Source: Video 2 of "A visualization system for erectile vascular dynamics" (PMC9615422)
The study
The authors dissect the corpus cavernosum (CC) from adult mice (mostly ICR strain), keep it as an explant and film how its blood spaces (sinusoids) and collagen-containing tissue respond to vasoactive drugs.

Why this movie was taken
To follow one cut CC explant, under 1 mm thick, held in Matrigel in HBSS under a stereomicroscope. Patent blue dye was injected before dissection; the paper says it stains the inside of the sinusoids strongly and the adjacent collagen fibres less. The image is greyscale, with no fluorescent reporter. The protocol gives phenylephrine first, then a mix of sodium nitroprusside, acetylcholine and prostaglandin E1, then phenylephrine plus endothelin-1, with pictures every 10 s. Which steps the file covers, and when drugs are added, is not marked. The mouse is presumably not castrated. No clock is printed; the scale bar has no printed length.

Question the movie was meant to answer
Do the explant's outline, internal spaces and collagen-containing tissue change during drug treatment, and if so where and how?

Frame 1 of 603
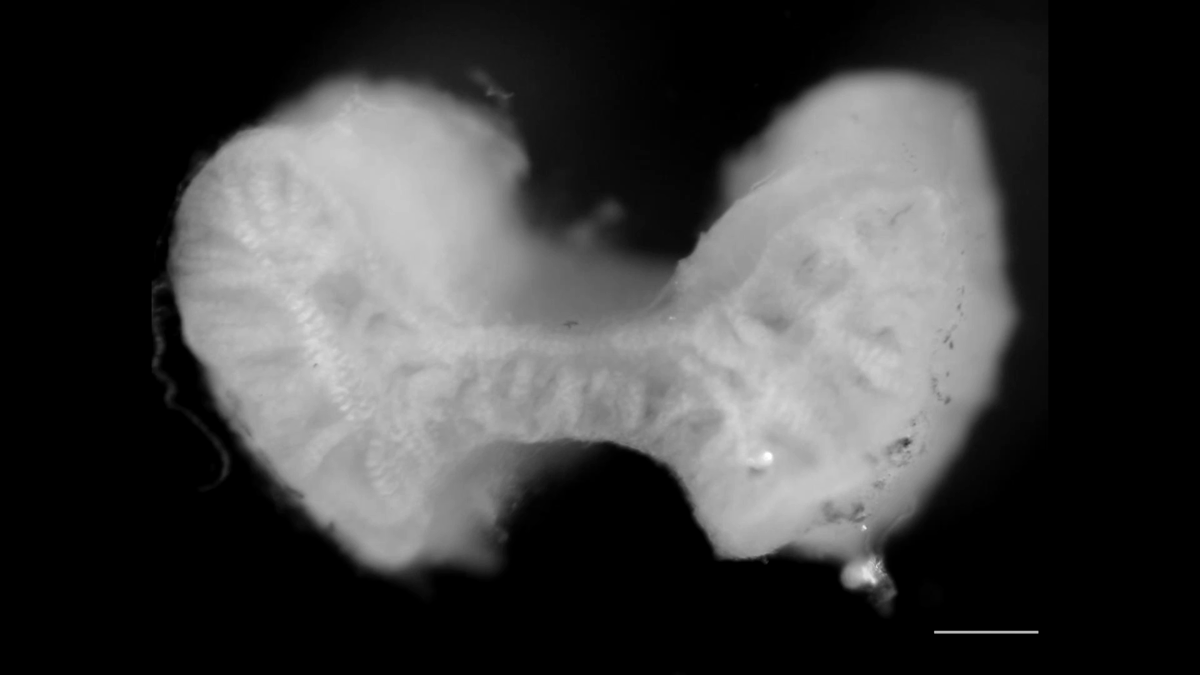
The corpus cavernosum is the erectile tissue of the penis: a sponge of endothelium-lined sinusoids, held in a collagen-rich meshwork with smooth muscle and wrapped by the tunica albuginea. In the living animal, noradrenaline and endothelin keep the muscle contracted and the sinusoids small. Nitric oxide, acting through cGMP, and prostaglandin E1, acting through cAMP, relax it so that blood fills the spaces and the collagen is put under tension. The drugs here imitate both sides of that balance. With no blood pressure in a cut slice, any movement should come mainly from muscle tone and the elastic recoil of the matrix.

At the start, the explant has two broad lobes joined by a narrow bridge, probably the paired corporal regions and the tissue linking them. Darker pockets in the lobes and bridge probably mark sinusoids, where the dye collects most, between paler collagen-containing tissue. Regular ripples along a pale band in one lobe suggest crimped collagen bundles, which elsewhere indicates fibres that are slack rather than stretched. The other lobe has more open-looking pockets. The tissue therefore looks unpressurised, with room to lengthen or fold further, but one frame cannot reveal its muscle tone or whether phenylephrine is already present.

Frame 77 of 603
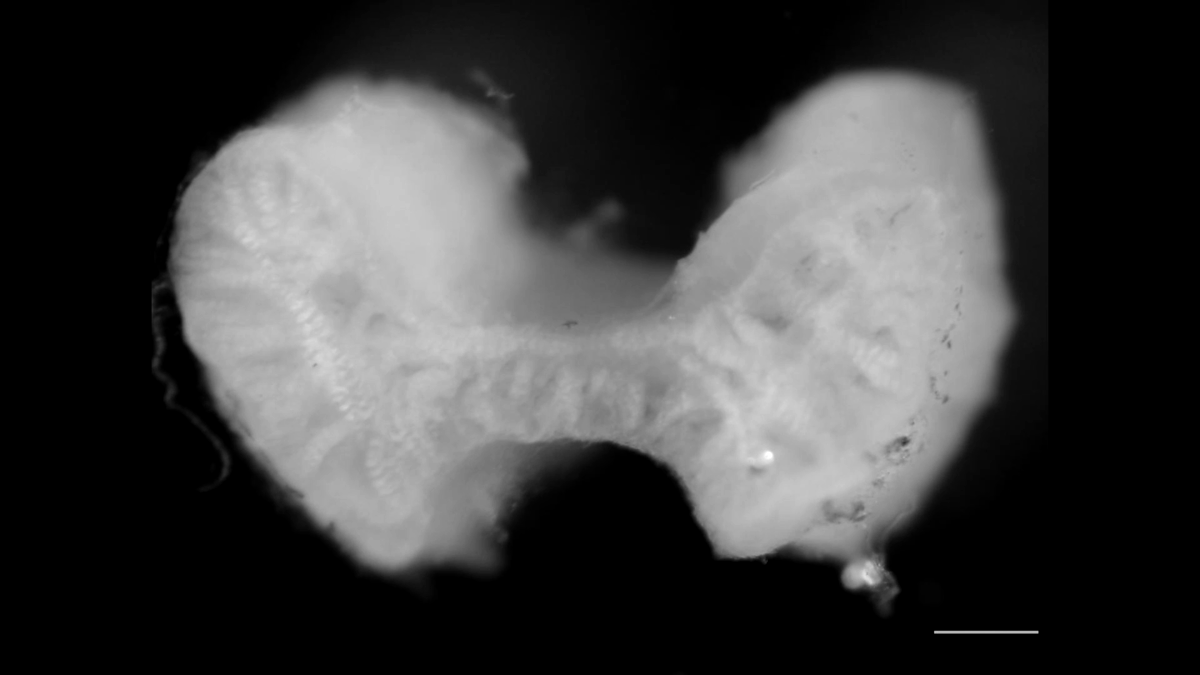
The explant holds a steady mechanical state: smooth-muscle tone, matrix recoil and the surrounding gel appear to be in balance. Both lobes keep their outlines, the bridge keeps its length and width, and the dye-darkened pockets that probably mark sinusoids neither open nor close clearly. The outer margins may have crept inward very slightly, but by too little to count as a contraction.

The pale bands keep their regular ripples, so the collagen has been neither drawn straight nor visibly folded further. Each picture is held for five frames, so at one picture every 10 s this covers only about 2.5 minutes, which may be too short for an agonist to soak through gel and tissue. The muscle may therefore be untreated, already held contracted by phenylephrine, or only beginning to respond; stillness cannot separate these. It does provide a stable baseline, with little sign of swelling or drift, for judging later movements.

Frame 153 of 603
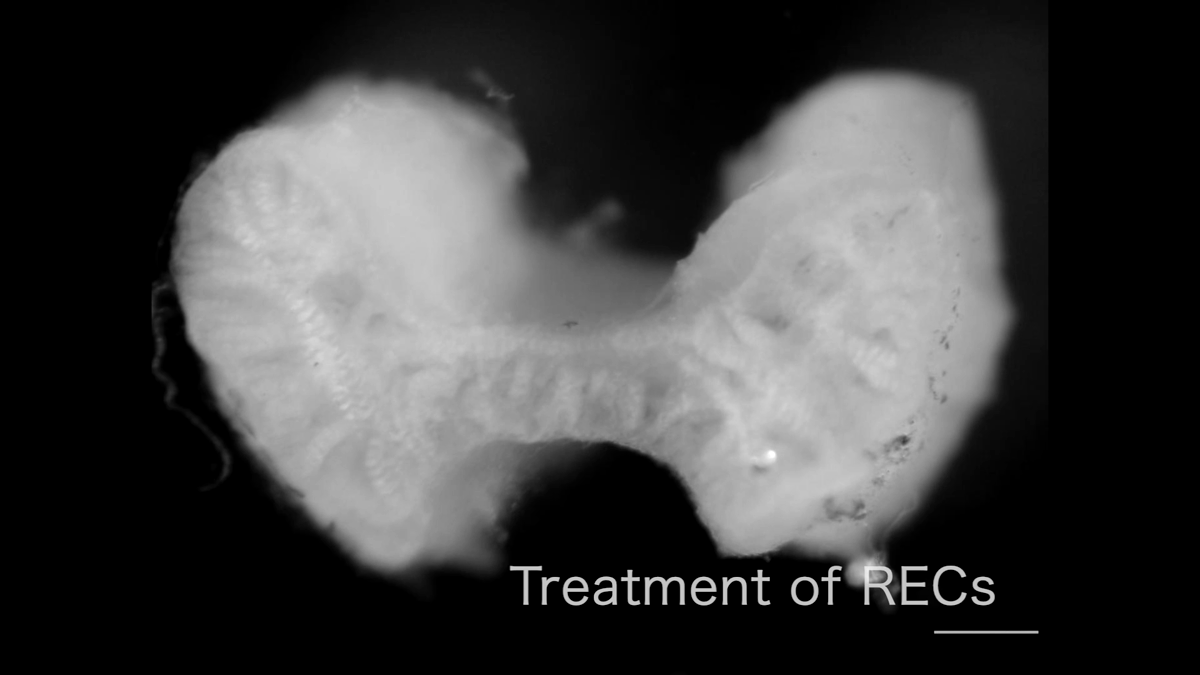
The explant is slowly drawing in, as smooth muscle gaining a little tone would do, when the movie announces "Treatment of RECs". The term is not spelled out; it probably means the relaxant mix of nitroprusside, acetylcholine and prostaglandin E1. If so, the period before it was probably the phenylephrine step, and this creep may be its contraction.

The movement is small, about half a percent of the explant's width over the latest 2.5 minutes, but it is steady. Both outer margins move inward, and the lower inner corner of the open-pocketed lobe backs away from the midline. That lobe is therefore narrowing from both sides, which drift cannot do, although settling in the gel could contribute. The bridge and the dye-darkened pockets keep their form, and the collagen bands remain rippled, so they are still slack.

No response to the RECs can be judged yet. Nitroprusside would release nitric oxide directly to the muscle, whereas acetylcholine needs surviving endothelium. Falling tone should then allow matrix recoil to widen the spaces or ease the ripples.

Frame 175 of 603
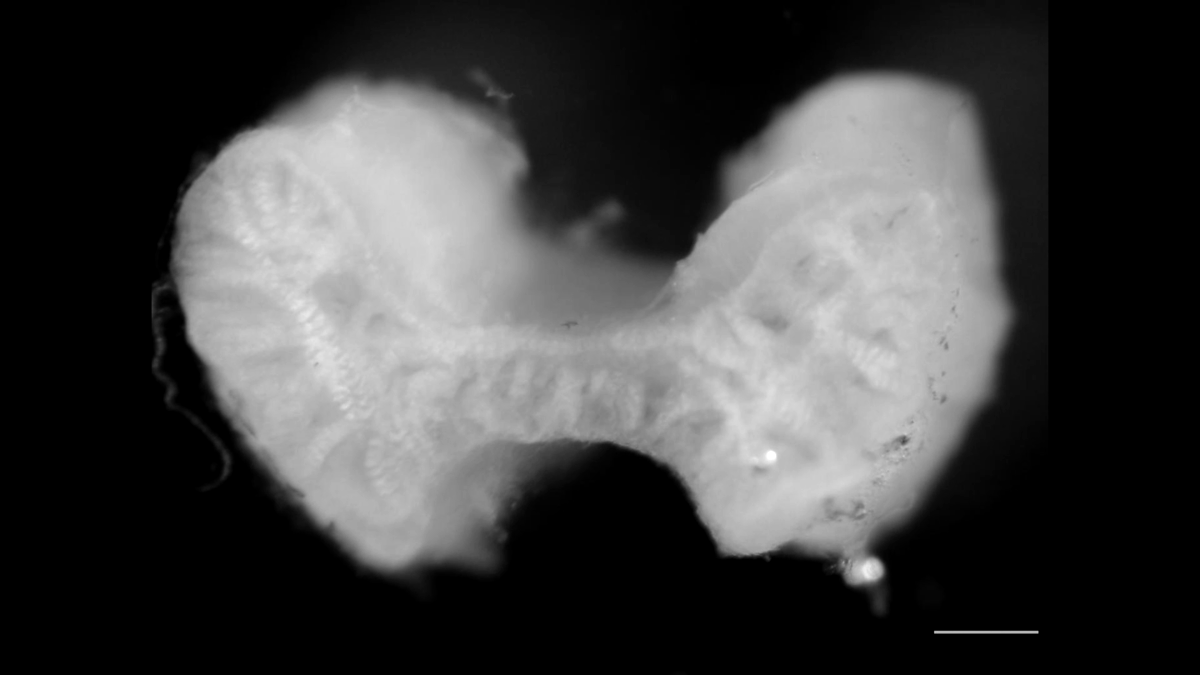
The explant has not visibly relaxed yet. Both lobes keep their outlines, the bridge keeps its length and width, and the dye-darkened pockets that probably mark sinusoids have not measurably widened. The collagen bands stand out more crisply in both lobes, but their ripples keep the same spacing, so the fibres remain slack rather than being drawn straight. The crispness arrives abruptly about 5.5 minutes into the movie, as the bridge blurs for a single picture and then recovers while the tissue also brightens. That fits a jolt, perhaps from fluid being added, with a change in focus or lighting, better than tissue remodelling.

If that disturbance marks the actual drug addition, the muscle has had only 10 to 20 s of exposure. The relaxants must still diffuse through gel and tissue, cGMP and cAMP must rise, and myosin must be dephosphorylated before tone falls. A lag is therefore expected, and this stillness does not yet argue against a response.

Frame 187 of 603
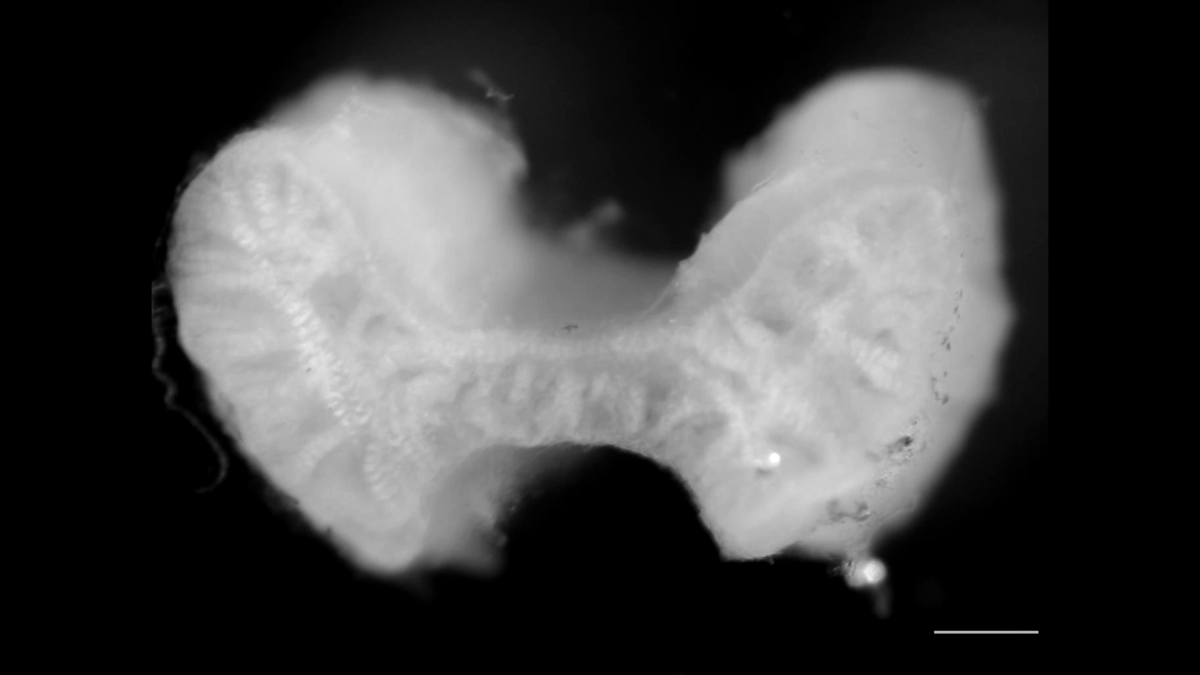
The explant has begun to spread, the first movement consistent with smooth muscle losing tone after the relaxants were announced. It starts 20 to 30 s after the disturbance that probably marks drug addition. The lobe with the long rippled band leads: its free edge and lower margin push outward, while the other lobe's outer rim has barely started. The strand outside the tissue is carried along by part of this distance, and the bridge shifts bodily without changing length. The lobe's parts move by different amounts, so this is expansion rather than drift or a focus change.

Nitroprusside-derived nitric oxide and prostaglandin E1 are probably raising cGMP and cAMP, lowering calcium and favouring myosin dephosphorylation. As active tension falls, compressed matrix can recoil and draw fluid into the spaces. Passive swelling remains possible, but the timing and the reversal of the earlier inward creep favour relaxation.

The dark pocket beside the long band, probably a sinusoid, opens by about 7% in each direction, and the small crescent-shaped pocket next to it opens too. The band lengthens by only about 1% and keeps its ripples, so it still has slack. This early response spans about 30 s.

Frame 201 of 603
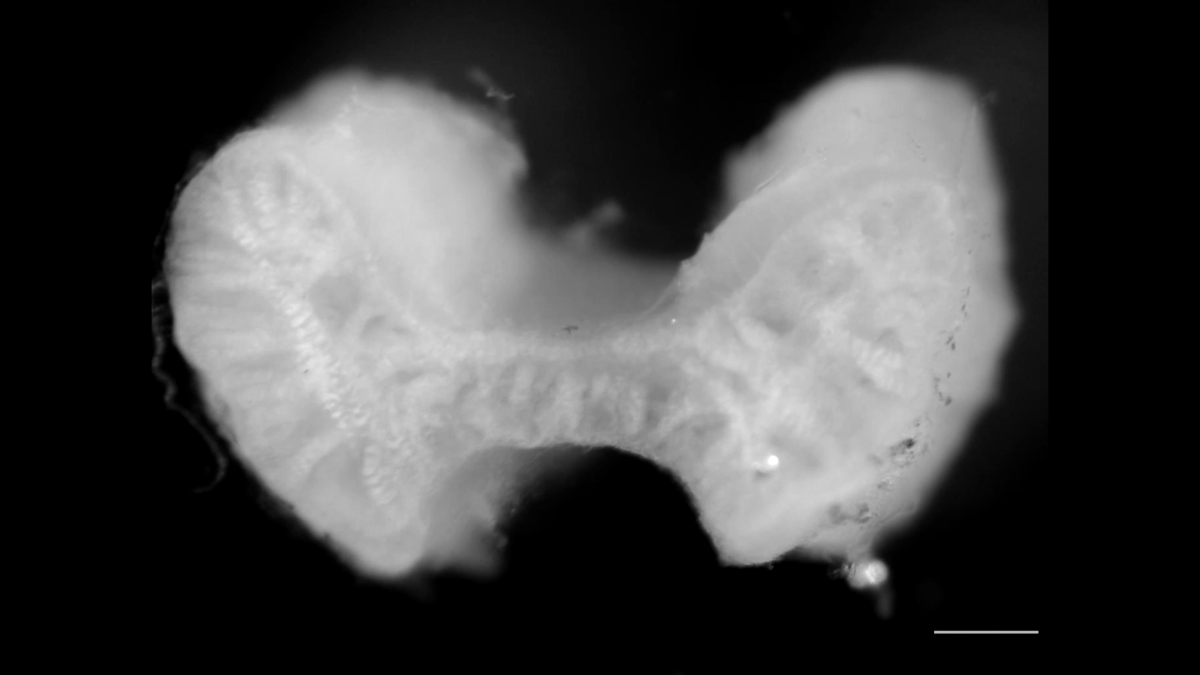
The explant keeps spreading, as expected if smooth muscle is still losing tone and the elastic matrix is recoiling. The two lobes push their outer margins in opposite directions, and the lower ends of both also advance, while the bridge holds its length and width, so this is expansion and not drift. In the lobe with the long rippled band, the free edge moves furthest, the band follows by a smaller distance, and the pocket beside it shifts least. The outside strand is pushed along by about half the rim's advance, probably because it is attached to the tissue or gel.

Displacement therefore builds up toward the rim: the pale spokes and darker spaces between band and rim, which had hardly stretched at first, now widen by about 4%. The pocket beside the band, probably a sinusoid, opens only a little further, so relaxation seems to be moving from the deeper tissue near the band out to the rim, though slack in the matrix could give the same order.

The ripples persist, so the collagen is still mostly taking up slack rather than bearing load. The advance is gradual, over about 30 s, consistent with continuing drug action and slow fluid entry. Passive swelling is still not excluded.

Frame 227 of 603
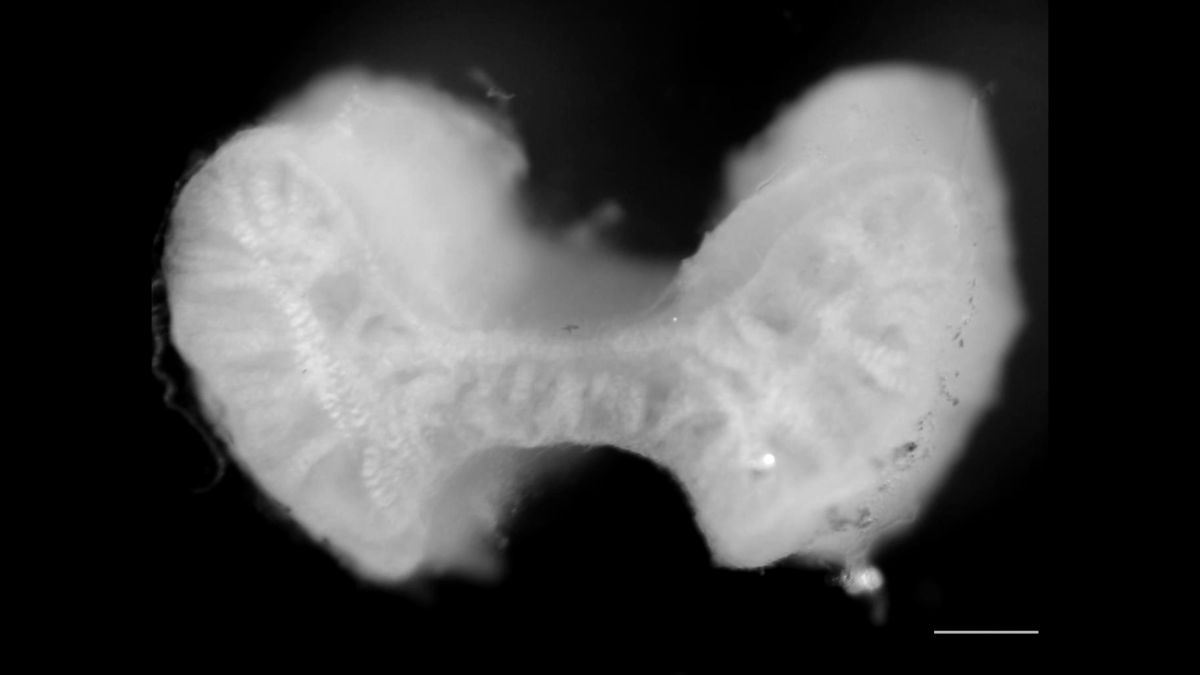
The explant is still expanding, and the open-pocketed lobe has now become the faster of the two. Its outer rim moves outward while its lower inner corner and a bright bead embedded nearby shift toward the midline and its lower end extends. The lobe is therefore widening on both sides of a nearly still centre, which drift cannot explain. The dark specks beneath the rim travel outward about as far as the margin, while the short rippled bundle inside them moves much less, so the tissue between the bundle and the rim is probably yielding most.

The other lobe is slowing but not finished: its free edge creeps on, and its lower margin and lower end still advance. It had covered half its spread within about 50 s of the probable drug addition, whereas the open-pocketed lobe needs about 90 s. Its muscle may have relaxed sooner, or drug may have reached it sooner. Its long band stays rippled.

The open-pocketed lobe's short bundle shows slightly fainter ripples, perhaps from early straightening, although a small focus change could do the same. This spread, over about 50 s, fits continued loss of tone with fluid entry; swelling remains possible.

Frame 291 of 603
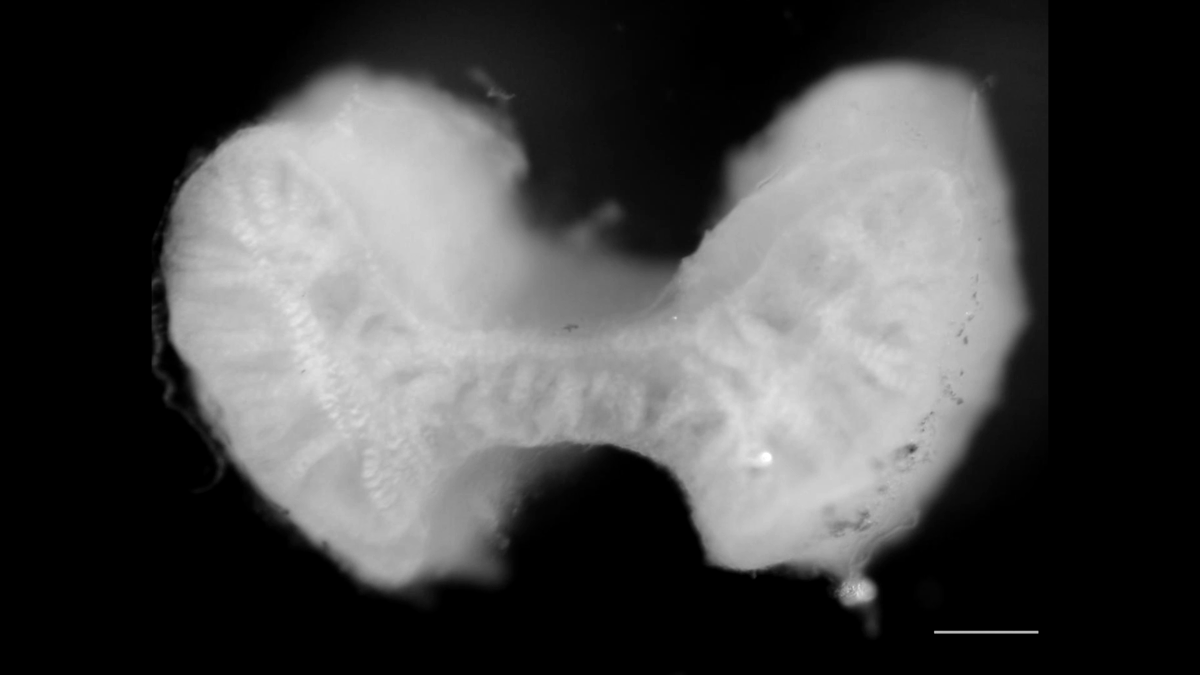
The explant keeps expanding but is slowing toward a new balance, as expected when smooth muscle has lost most of its drug-sensitive tone and the matrix approaches its unstressed size. In the open-pocketed lobe, the outer rim and dark specks advance slightly, while the lower inner corner moves further toward the midline. Most of this comes in the first half of the interval, with little after that. The other lobe changes as much, but at its lower end, which still descends while its free edge is nearly still; the bridge keeps its shape.

The bead hanging from the open-pocketed lobe descends further than the nearby margin, probably as a loose surface fold opens, so it overstates the muscle response. The long collagen band has lengthened by only about 2 to 3% since before the relaxants and remains rippled, so even this expansion has not taken up its slack. The dark pocket beside it stays open at close to its new size. Slowing over about 2 minutes fits relaxation nearing completion, but swelling could also level off; reversal by a constrictor would separate them.

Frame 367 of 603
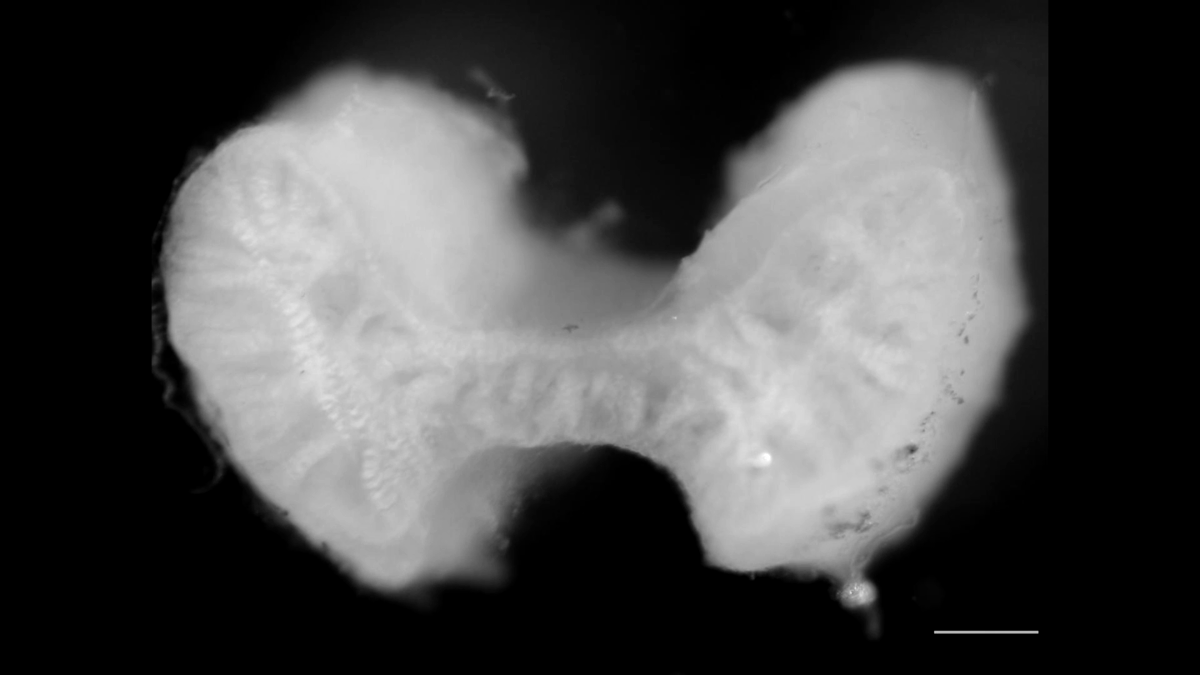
The explant has settled at its expanded size, so smooth-muscle tone, matrix recoil and fluid entry appear to have reached a new balance. Both lobes hold the margins they gained, and the bridge and the opened dye-darkened pockets, probably sinusoids, keep their form. Only a trace of downward creep remains at the lower ends and in the loosely hanging bead, and it is too small to count as further relaxation.

The long collagen band keeps its ripple spacing. Muscle relaxation alone has therefore not pulled these fibres taut; in an intact organ, blood pressure would supply the missing stretch.

This plateau lasts about 2.5 minutes without recoil, so any relaxation is being sustained and tone has not visibly returned. Steady, unlimited swelling now looks less likely, although swelling that has reached equilibrium would look the same. The stable size gives a second baseline against which a constrictor response can be judged.

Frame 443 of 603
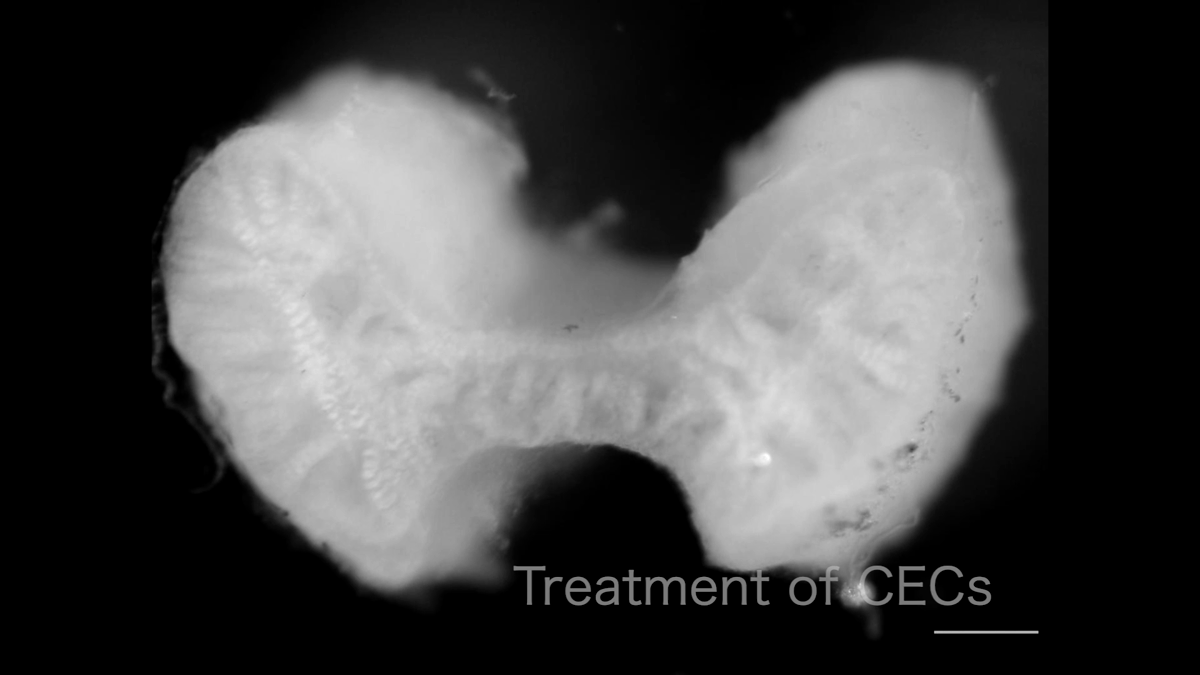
The explant is still resting at its expanded size, with muscle tone, matrix recoil and fluid content apparently in balance, as the movie announces "Treatment of CECs". The term is not spelled out, but it probably means the constrictor pair, phenylephrine plus endothelin-1. Both lobes hold their gained margins, the bridge keeps its form, and the long collagen band keeps its ripples. The opened dye-darkened pockets neither narrow nor widen further, and even the loosely hanging bead has almost stopped descending.

The plateau has now lasted about 5 minutes, so it makes a firm baseline just before the switch. No constrictor response can be judged yet. Phenylephrine should act through α1-adrenoceptors and endothelin-1 mainly through ETA receptors. Both raise calcium and engage RhoA/Rho-kinase, which favours myosin phosphorylation. A lag is possible, as with the relaxants, and any remaining nitroprusside or prostaglandin could blunt the contraction. Inward movement of the rims would support reversible muscle tone over simple swelling.

